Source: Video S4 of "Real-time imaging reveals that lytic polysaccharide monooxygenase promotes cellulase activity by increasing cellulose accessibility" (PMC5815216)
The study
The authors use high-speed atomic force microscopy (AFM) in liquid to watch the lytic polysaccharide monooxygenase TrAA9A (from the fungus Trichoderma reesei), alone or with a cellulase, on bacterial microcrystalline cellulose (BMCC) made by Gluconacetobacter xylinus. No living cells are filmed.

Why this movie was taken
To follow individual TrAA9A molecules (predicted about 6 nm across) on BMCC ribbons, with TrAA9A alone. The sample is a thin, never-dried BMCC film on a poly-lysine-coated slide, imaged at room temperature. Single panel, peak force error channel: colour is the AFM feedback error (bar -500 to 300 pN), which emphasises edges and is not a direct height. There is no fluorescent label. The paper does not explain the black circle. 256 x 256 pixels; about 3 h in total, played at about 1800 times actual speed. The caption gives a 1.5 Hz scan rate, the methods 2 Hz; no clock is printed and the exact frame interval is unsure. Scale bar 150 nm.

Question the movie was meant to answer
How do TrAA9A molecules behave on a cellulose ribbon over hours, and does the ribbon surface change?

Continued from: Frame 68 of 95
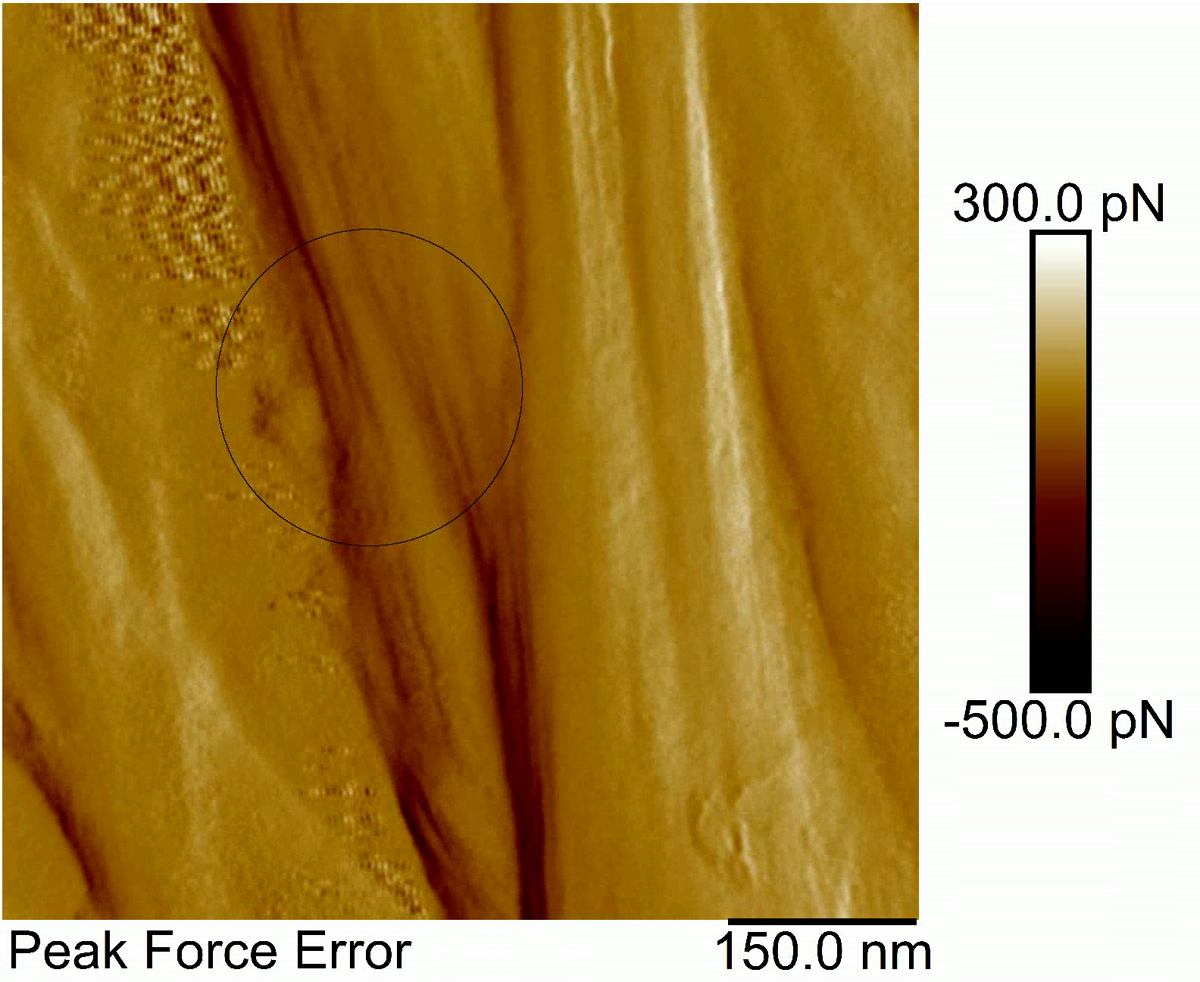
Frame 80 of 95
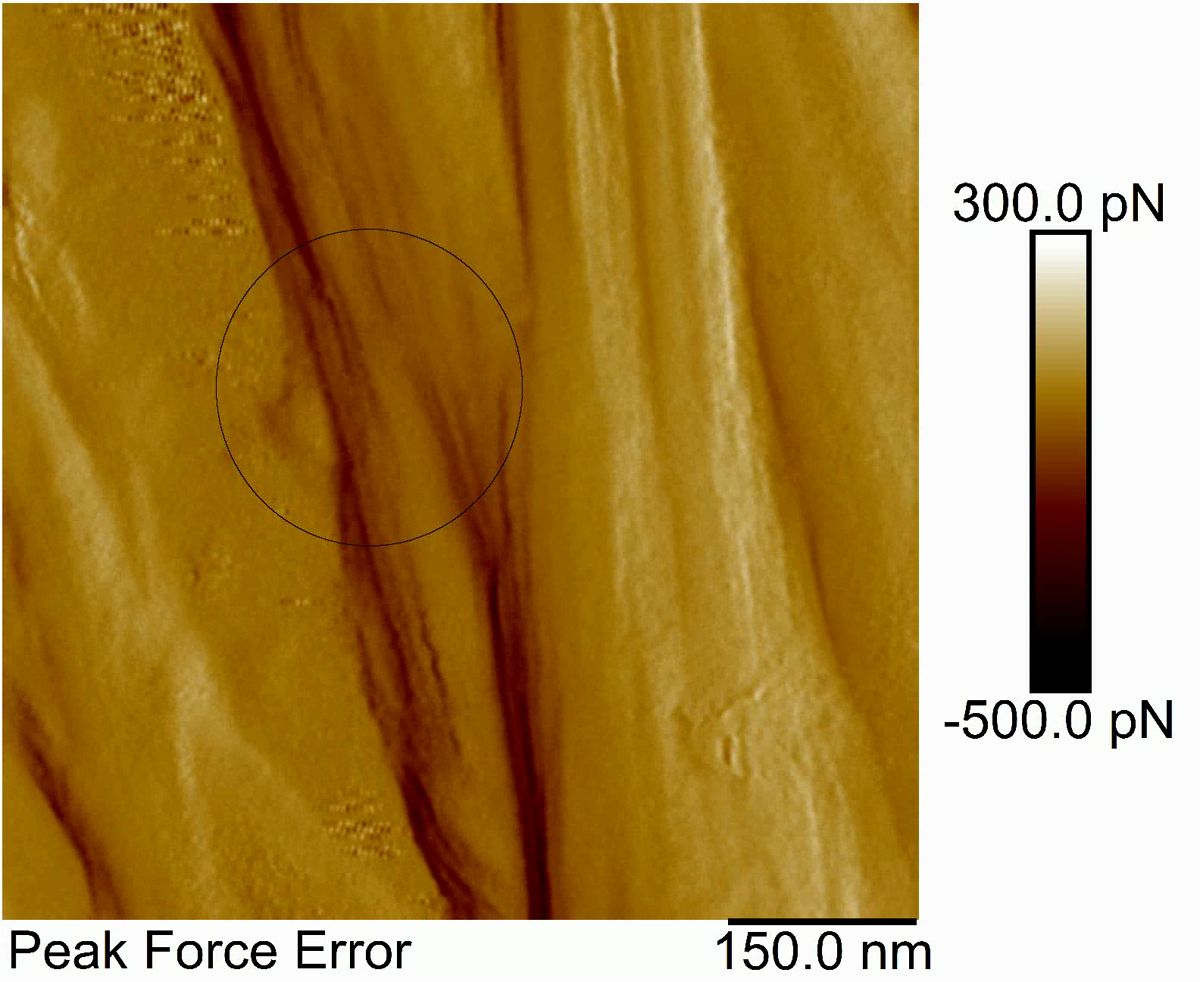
The loose flap near the broad ribbon's lower end makes the interval's most abrupt change. Between two scans it jumps tens of nanometres up the ribbon, against almost no matching drift, and spreads into a crumpled sheet with long raised edges. For the next several scans it alternates: long creases when the tip scans up the field, a compact loop or faint fold when it scans down, ending as an angular crease. Cellulose that refolds in step with the scan direction is being pushed by the tip, so this is peeling and refolding of an attached sheet under load. Oxidative cuts may have freed its edge, but no followable enzyme links TrAA9A to the site.

The middle bundle keeps its second rearrangement and loosens a little further. Its left cleft stays straight, while early in the interval the single seam off the right-hand cleft becomes a small fan of fine grooves inside the circle, which then persists. Several microfibrils have probably come apart side by side, by slippage rather than visible loss of material. Below the circle, wavy grooves along the left cleft sharpen in the last scans, perhaps from further separation, though a change in tip contact could also reveal them.

The clump beside the former kink switches between a smooth, rounded mound and a rough, angular outline and ends fainter, as flexible cellulose would; the curl below it comes and goes, then disappears.

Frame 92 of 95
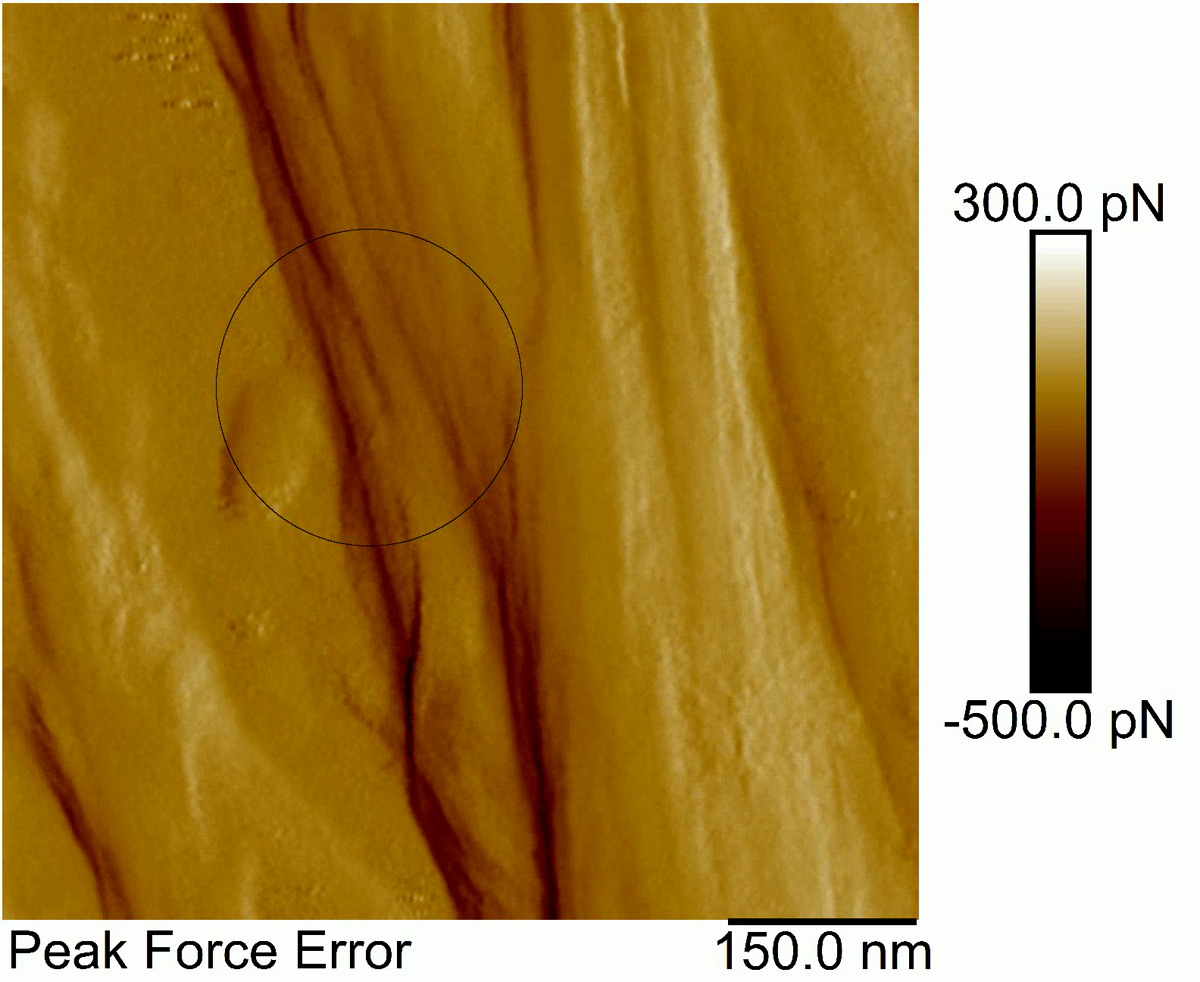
The middle cellulose bundle rearranges a third time, now lower along the same left cleft. For the first half of the interval its wavy grooves persist below the circle, while a fine branch splays outward from the cleft. Then, between one scan and the next, the parallel grooves give way to one deep, bent cleft, with the splayed branch beside it, and this holds to the end. Loosened microfibrils have probably swung sideways and packed against their neighbours, opening a single gap. That favours real separation over tip contact as the cause of the earlier grooves. A third abrupt step in one bundle suggests strain released in stages; oxidative cuts could supply the weak points, but repeated tip loading alone could do it.

Just before the gap opens, partway through the preceding scan, the angular clump beside the former kink turns into a smooth mound, which then broadens until its outer edge lies farther from the cleft. The two changes fall so close together that one may have helped release the other, or both may answer the same tip pass. Mobile cellulose remains the likeliest identity of the mound.

The broad ribbon's flap loses its crease and flattens into faint wrinkles. That ribbon does not thin, and no TrAA9A can be followed.

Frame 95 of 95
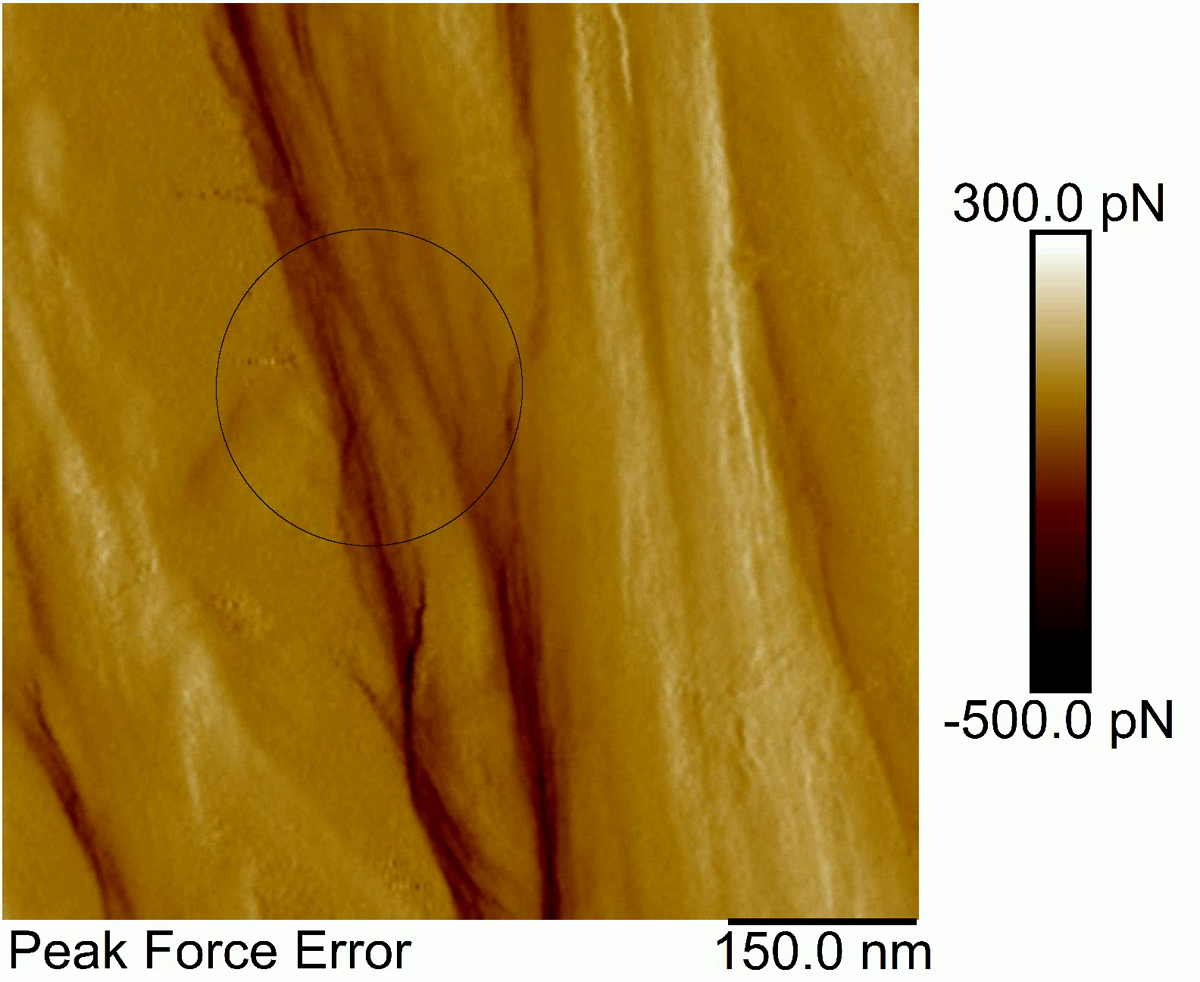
The middle cellulose bundle ends the movie holding its third rearrangement. Over these last few minutes the deep, bent cleft and its splayed branch keep their shape, and the fan of grooves inside the circle persists, so the separated microfibrils have neither closed up nor visibly split further. Beside the former kink, the mound's sharp outer edge softens within one scan into a low, faint slope and stays that way. Loosely held cellulose probably slumped flatter there, although weaker tip contact could also soften an edge. The broad ribbon keeps its width and its faintly wrinkled flap.

Over the whole movie, this surface changed by abrupt local slippage and splitting between microfibrils, without general thinning. TrAA9A cutting chains and weakening the packing could prepare such slips, but the second slip came as the tip crossed the kink, and the flap refolded in step with scan direction. Tip force is therefore the better supported trigger, and without an enzyme-free control the enzyme's share cannot be judged. The enzyme-sized dots suggest at most brief visits, and no single TrAA9A could be followed here.

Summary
Bacterial cellulose ribbons are bundles of microfibrils held side by side. From other work, LPMOs such as TrAA9A bind crystalline surfaces and, given a reductant and O2 or H2O2, cut chains in place; in wood fibres such nicks weaken cohesion, and the fibre comes apart when mechanical force follows (PMC5223172). Times assume about 3 h in total.

The middle bundle starts smooth, with a small kink in its left cleft. By about 15 min its microfibrils have shifted abruptly into a curved shoulder, which fades over the next hour while a narrow fork off the right cleft persists. Around 2 h the left cleft straightens partway through a single scan, just as the tip crosses the kink, and the fork lengthens, soon becoming a fan of grooves. Around 2 h 45 min, wavy grooves lower on the left cleft give way, between two scans, to one deep, bent gap, with a splayed branch beside it, which lasts to the end.

A loose flap on the broad ribbon repeatedly refolds, at one stage in step with the scan direction, then flattens. Ribbons do not visibly thin. Strain released at weak contacts is my likeliest reading, with the tip as trigger for at least the second slip; whether enzyme cuts made the contacts weak is not shown.

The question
The movie answers this partly. The surface does change: local rearrangement and splitting between microfibrils come in abrupt steps separated by quiet periods (frames 7, 65 and 87, with the fan of grooves by 71; the end state persists in 95). General thinning or fraying is not seen. In another AFM study, an LPMO with ascorbate thinned small fibrils from the sides over 12 h (PMC4276861), a longer exposure than here.

The behaviour of TrAA9A is not resolved. Enzyme-sized dark dots appear on the broad ribbon in frames 31 and 32 and again between frames 44 and 54, then vanish. They suggest brief visits at most. A related LPMO stays about one minute per visit (PMC5638905), too short to follow at about two minutes per scan, and the dots are commoner in one scan direction, so dragged debris or noise could explain them. Without an enzyme-free control the changes cannot be assigned to TrAA9A.

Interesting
1. The middle bundle yields three times, each at or along the left cleft that began kinked, while the broad ribbon keeps its width. Existing bends may concentrate strain or expose cut sites. I am fairly confident of the clustering, and of the tip's part in the second step (frame 65), where old and new shapes meet in one scan at the kink. Compare kinked and straight ribbons with active enzyme, copper-free enzyme and buffer, at several tip forces.

2. The flap on the broad ribbon jumps tens of nanometres upward at frame 73, shows long creases in upward scans and compact folds in downward ones to about frame 80, and lies nearly flat by frame 95. It is probably a sheet of cellulose attached at one edge, pushed by the tip. I am fairly sure of the tip's role, less of what freed the sheet. Pausing the scan and recording height at lower force would show whether it moves by itself.

3. A clump beside the former kink appears at frame 66, one scan after the slip, turns from an angular outline to a smooth mound at frame 86, just before the third step, and ends as a faint slope. It could be displaced cellulose or, less likely, clustered enzyme. My confidence is low. Labelled TrAA9A with correlated fluorescence, or adhesion and stiffness maps, could distinguish them.

